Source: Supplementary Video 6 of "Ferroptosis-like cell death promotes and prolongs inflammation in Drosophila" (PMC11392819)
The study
The authors mostly film dying cells and macrophages in wounded living Drosophila embryos. They also use human intestinal epithelial Caco-2 cells, grown on Matrigel as 3D organoids, as a mammalian comparison.

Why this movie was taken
It tests how the two dyes used in the fly behave in mammalian cells given a ferroptosis inducer. Top row: organoid with ML162 (4 µM), a GPX4 inhibitor used to induce ferroptosis. Bottom row: a different organoid with ML162 plus liproxstatin-1 (4 µM), an established inhibitor of ferroptosis. Left: DIC (transmitted light). Right: fluorescence of the same field, with annexin V (CF568, red), which binds phosphatidylserine and can label dying cells, and SYTOX Green (green), a dye that cannot cross intact membranes and enters cells when the membrane is breached. Inverted microscope with CCD camera. The printed clock runs from 0 to 720 min over 46 frames (about 16 min apart if even). Whether 0 min is the moment of drug addition is not stated. No scale bar is given.

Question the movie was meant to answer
How do organoid shape and the two dye signals behave over time under each treatment?

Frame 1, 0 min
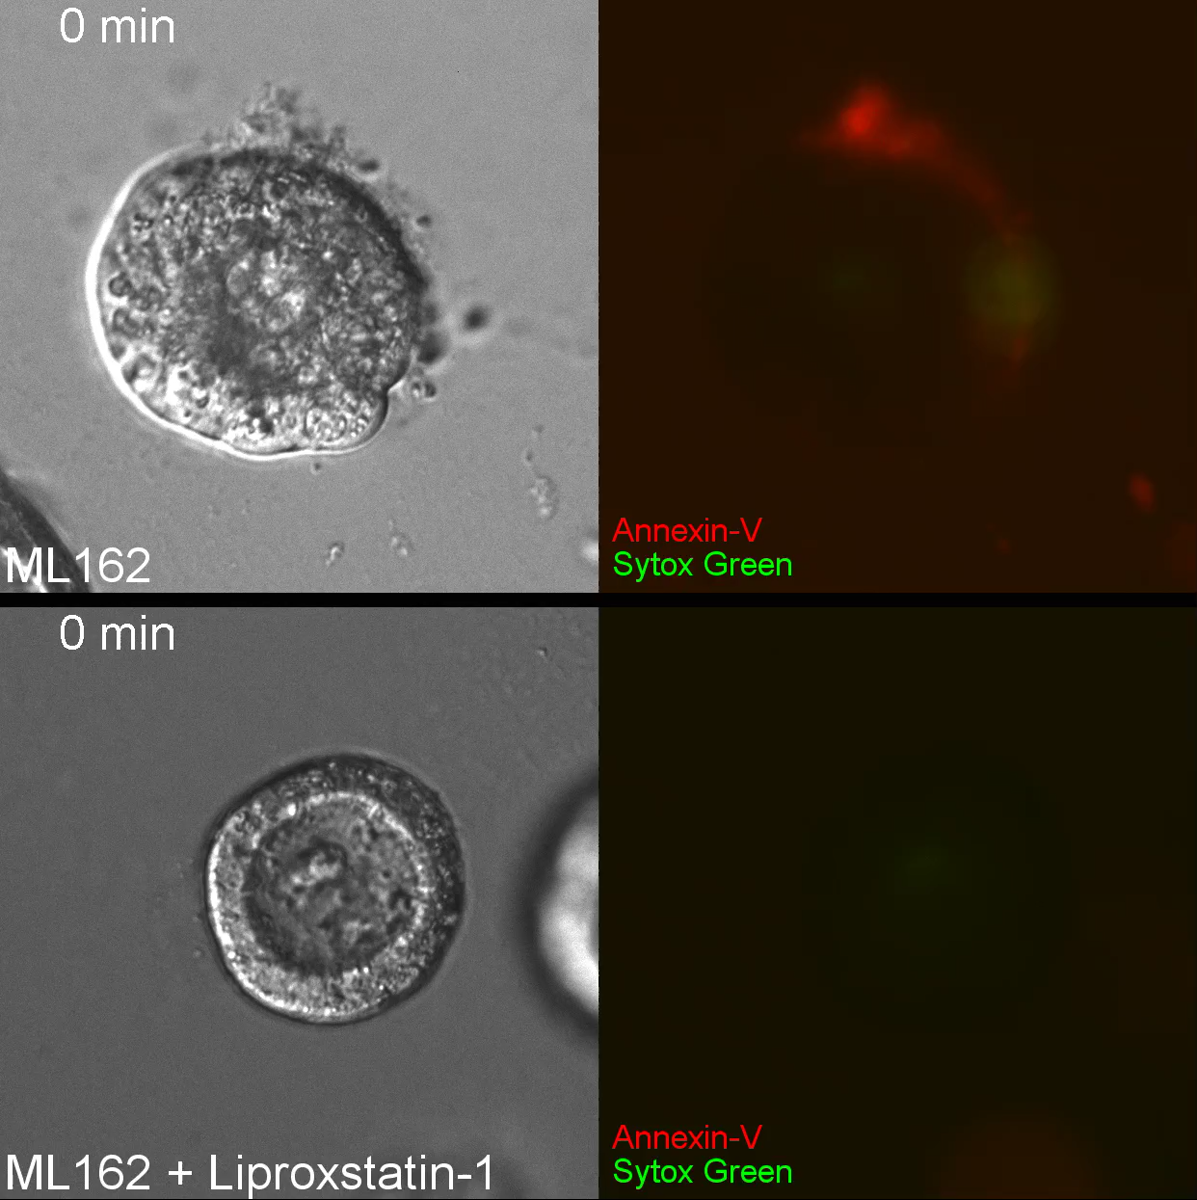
Caco-2 cells in Matrigel build a closed cyst: a polarised epithelium, typically with its apical side facing a central lumen and tight junctions sealing cell to cell. Each cell's membrane is rich in polyunsaturated phospholipids, which iron-driven chemistry can peroxidise; GPX4 normally reduces those lipid peroxides. ML162 blocks GPX4, so peroxides should build up until membranes fail, whereas liproxstatin-1 traps the lipid radicals and should stop the chain reaction without restoring GPX4. Annexin V will report accessible phosphatidylserine, either flipped outward or reached through a torn membrane, and SYTOX Green will report nucleic acid exposed by a breach.

At the start, most cells in both organoids still exclude SYTOX and bind little annexin V. The liproxstatin-treated organoid keeps a smooth wall around a distinct interior, probably its lumen, with only a trace of central SYTOX-channel signal, perhaps autofluorescence or shed material. The ML162 organoid is largely intact and rounded, but its wall and lumen are harder to separate, and granular debris clings to one flank. Annexin V marks that flank, and a weak, diffuse SYTOX patch lies beside it, so some cells there are probably already dead or shed. Whether ML162 caused this is unclear: drug timing is unstated, and the two organoids did not start alike.

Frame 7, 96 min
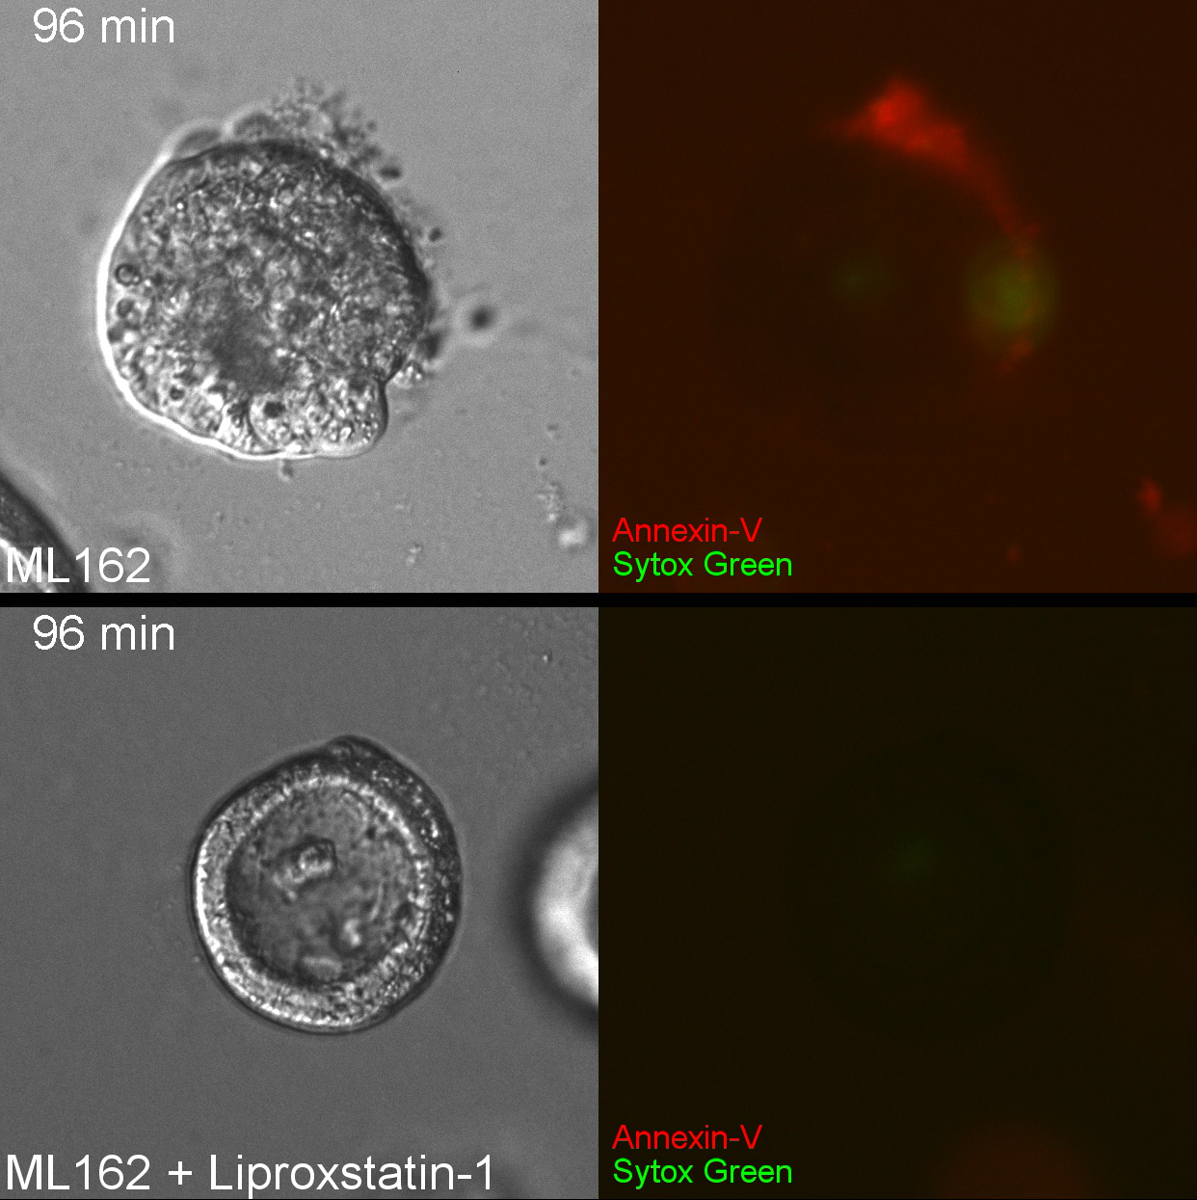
The ML162 organoid's surface is starting to deform while most of its cells still keep SYTOX out. Beside the annexin V-bound debris, smooth, clear blisters lift from the margin at about 80 min and are larger by 96 min. Such blisters could form as peroxidised membranes leak ions and cells take up water, but actomyosin-driven blebbing would look similar, so they are not yet proof of ferroptosis. A lobe on the opposite margin rounded outward, most clearly around 48 to 64 min, then partly flattened, so that bulge was not a one-way step to rupture. The central bright structure also lost definition, through either luminal change or focus.

Annexin V and SYTOX remain confined mainly to the flank marked at the start; the slight annexin V gain comes with a rising background, so it shows no clear new spread of death.

With liproxstatin-1, the epithelium keeps its wall and open lumen and gains no dye. Its small new bump shows that modest shape change alone does not signal lysis.

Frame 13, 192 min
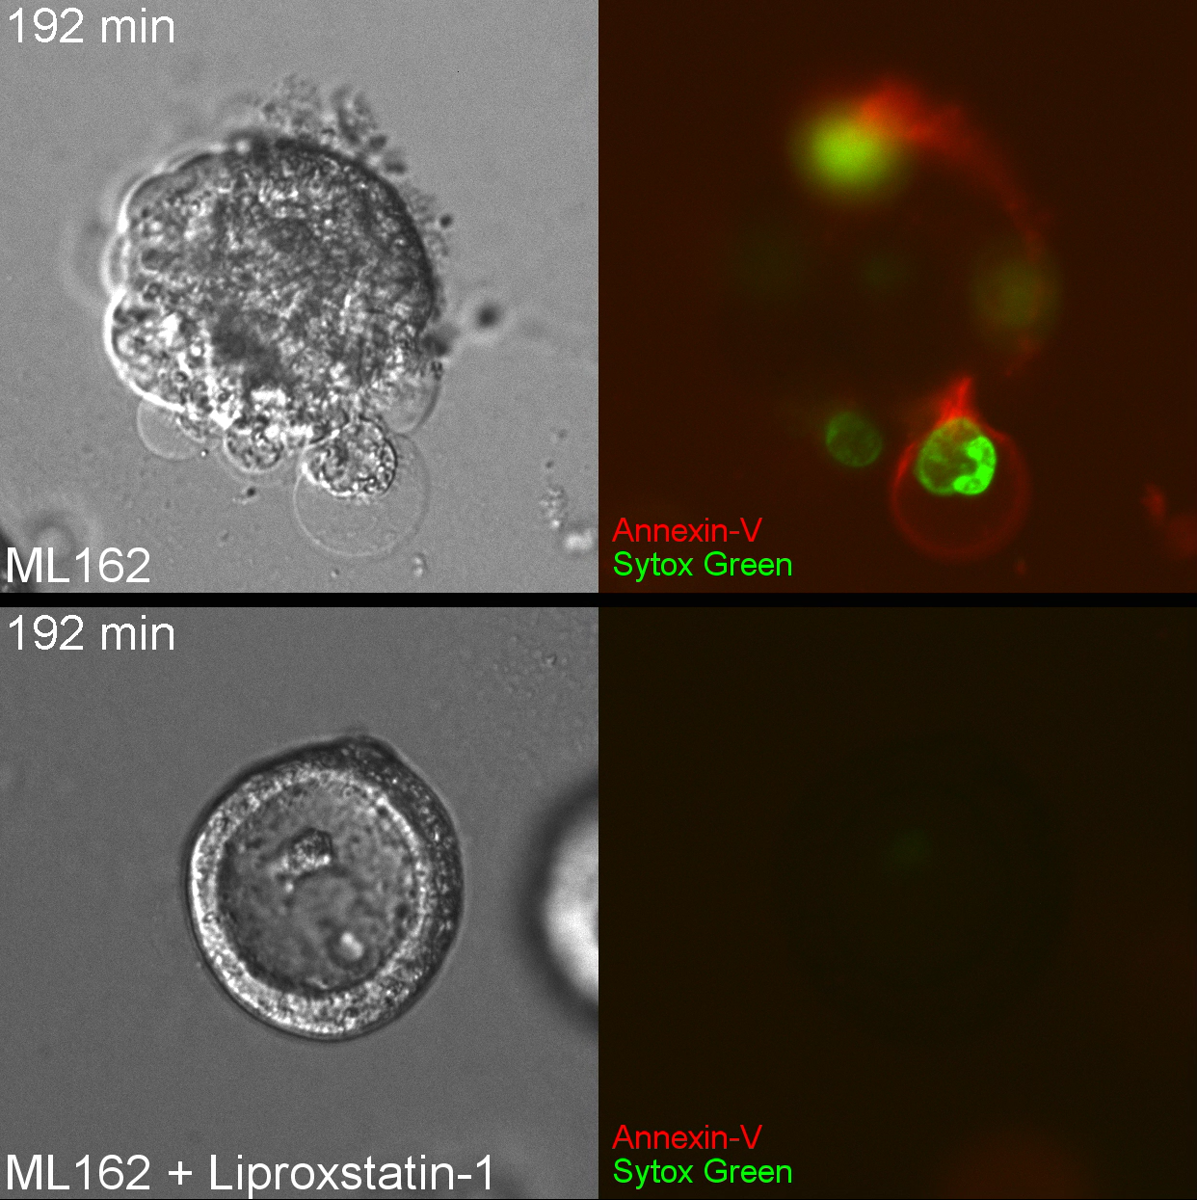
Cells in the ML162 organoid are now swelling and then losing their membrane barrier, a few at a time. Beside the debris, the early blisters vanish from view at 128 min just as an out-of-focus SYTOX patch appears there and then intensifies, the first new breach. Away from the debris, the lobe that bulged earlier inflates a thin, clear balloon from about 112 min, which grows through 144 min with no dye signal. By 160 min SYTOX fills its granular interior and annexin V outlines the balloon, both brightening afterwards; the interior has about three rounded lobes, so more than one cell may share this balloon. Its neighbour balloons from about 144 min and admits SYTOX by 192 min without a clear annexin V ring.

Swelling therefore precedes the breach by roughly 30 to 50 min at all three sites. This fits peroxidised membranes leaking ions and drawing in water, as in other ferroptotic cells whose lysis is delayed by osmotic protectants (PMC8167089), better than brief actomyosin blebbing. Around the first balloon the dyes appear within one sampling interval, so annexin V may be reaching inner-leaflet phosphatidylserine through the breach.

The liproxstatin-1 organoid keeps its wall, lumen and dye exclusion while widening by about 8% in diameter since the start, consistent with lipid peroxidation driving the lysis, though this is one organoid per treatment.

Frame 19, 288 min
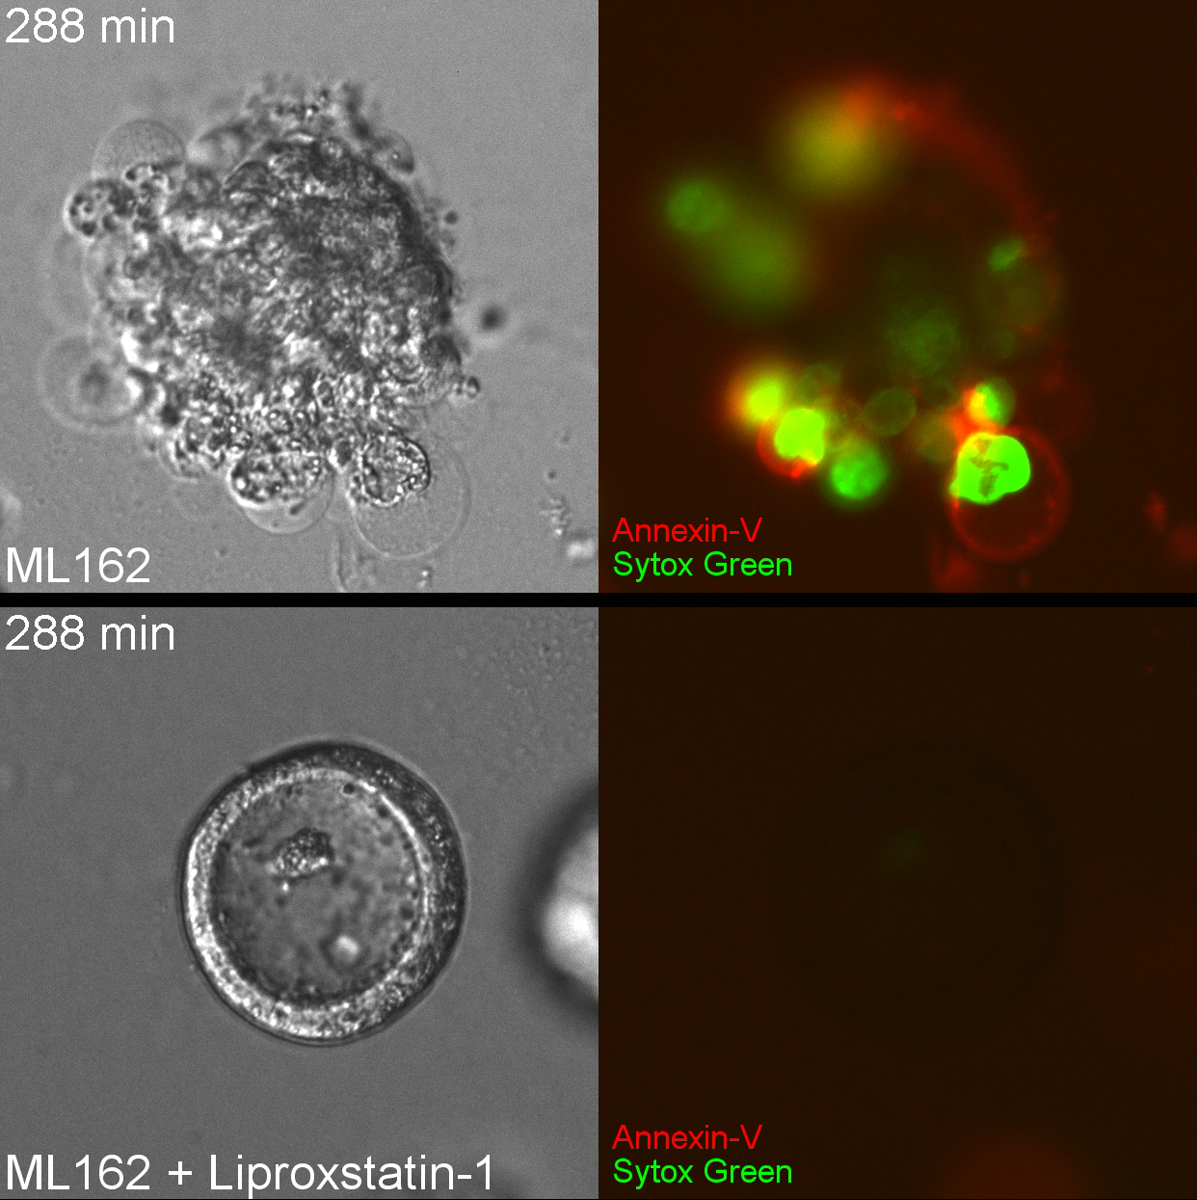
Lytic death is now spreading through the ML162 organoid, and the epithelium is coming apart as its cells round up and separate. Next to the cell that admitted SYTOX by 192 min, a neighbour that had already ballooned shows SYTOX and an annexin V ring together at 208 min. More cells beside these and beside the first balloon follow by 224 min, and several dimmer ones deeper in the cluster by 288 min. Neighbours failing in turn could mean that peroxidation passes between cells, as in ferroptotic trigger waves in human cell cultures, which travel at about 5.5 µm per minute (PMC11639682). Such a wave would probably cross a small organoid in well under the three hours already elapsed since the first breaches began, and separate sites on other margins also light up, so independent cells reaching threshold at different times remains possible.

The first balloon shrinks only slightly and keeps its annexin V outline while SYTOX floods its granular interior, so its membrane leaks without disintegrating. From 256 min a new clear balloon rises on the margin between these two sites and still carries no dye at 288 min; whether it will breach cannot be told yet.

With liproxstatin-1, the epithelium stays sealed and gains no dye, and its earlier bump has flattened, so that deformation was reversible.

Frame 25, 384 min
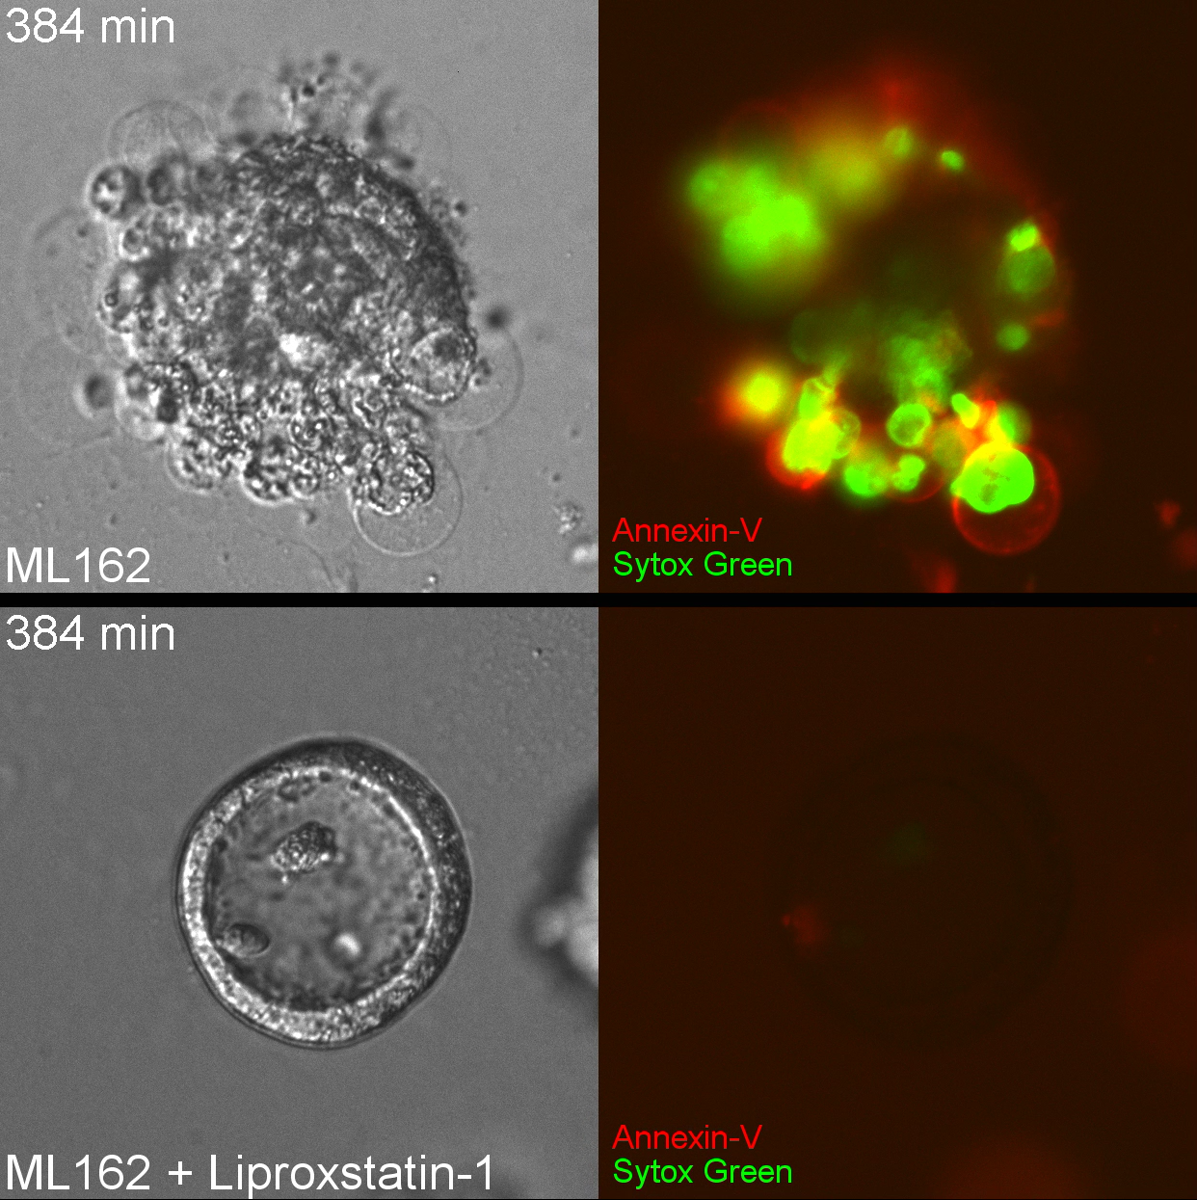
Lytic death is now reaching most regions of the ML162 organoid, still cell by cell. The balloon that rose at 256 min gains a faint annexin V outline at 304 to 320 min while no new SYTOX signal appears beneath it, then collapses by 336 min, leaving a folded remnant; a cell body at its base fills with SYTOX at 336 to 352 min inside a smaller annexin V ring. If that body owned the balloon, phosphatidylserine became accessible one or two frames before SYTOX entered. Cells deep in the cluster that were barely SYTOX-positive brighten steadily, so dye entry probably continues for hours after the first leak, though overlap and focus also affect brightness. New small SYTOX-positive bodies appear near the old debris at about 352 to 368 min, scattered starts that do not need contact with the earliest dead cells. A margin cell inflates another large clear balloon from about 352 min without obvious dye, while the first balloon persists, smaller and annexin V-ringed.

The liproxstatin-1 epithelium stays sealed, but at 368 min an oval body appears at its luminal surface, carrying a weak SYTOX signal, and annexin V marks the adjacent wall in the same frame. One cell has probably died and been extruded, perhaps by apoptosis, which liproxstatin-1 would not be expected to block; tight junctions may limit how much dye reaches it. At the edge of that field, a neighbouring structure sheds a small body from 384 min.

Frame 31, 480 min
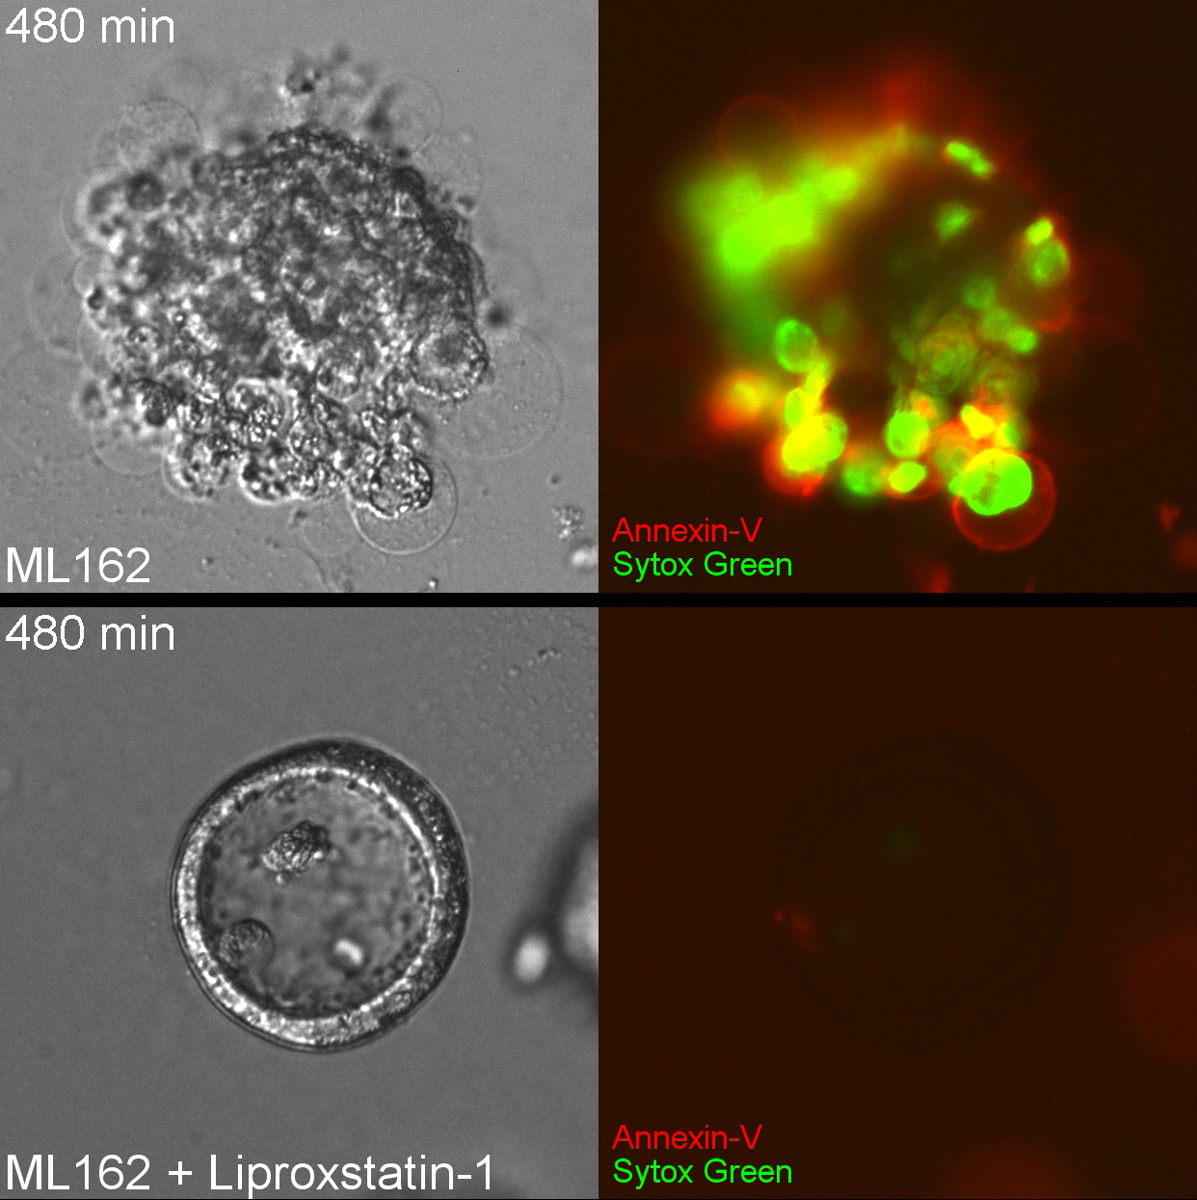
Membrane failure is still recruiting cells in the ML162 organoid, and the last smooth part of its wall is breaking into rounded, granular cells. A cell deep on one side goes from a faint, broad SYTOX signal to a compact, bright body over about 50 min. Separate cells in the interior and on the far margin turn positive by about 416 min, and more join near that margin by 464 to 480 min. In the deep cluster, annexin V builds up on folded membranes after SYTOX had already entered, fitting the larger protein reaching inner phosphatidylserine through existing breaches. The large margin balloon expands further and gains a faint annexin V outline, but its cell body still shows no clear SYTOX. That cell may therefore expose phosphatidylserine before a breach large enough for SYTOX, so the dye order may differ between cells.

With liproxstatin-1, the epithelium stays sealed. The luminal body rounds and turns granular, while the neighbouring annexin V patch does not spread, consistent with an isolated loss rather than propagating lysis.

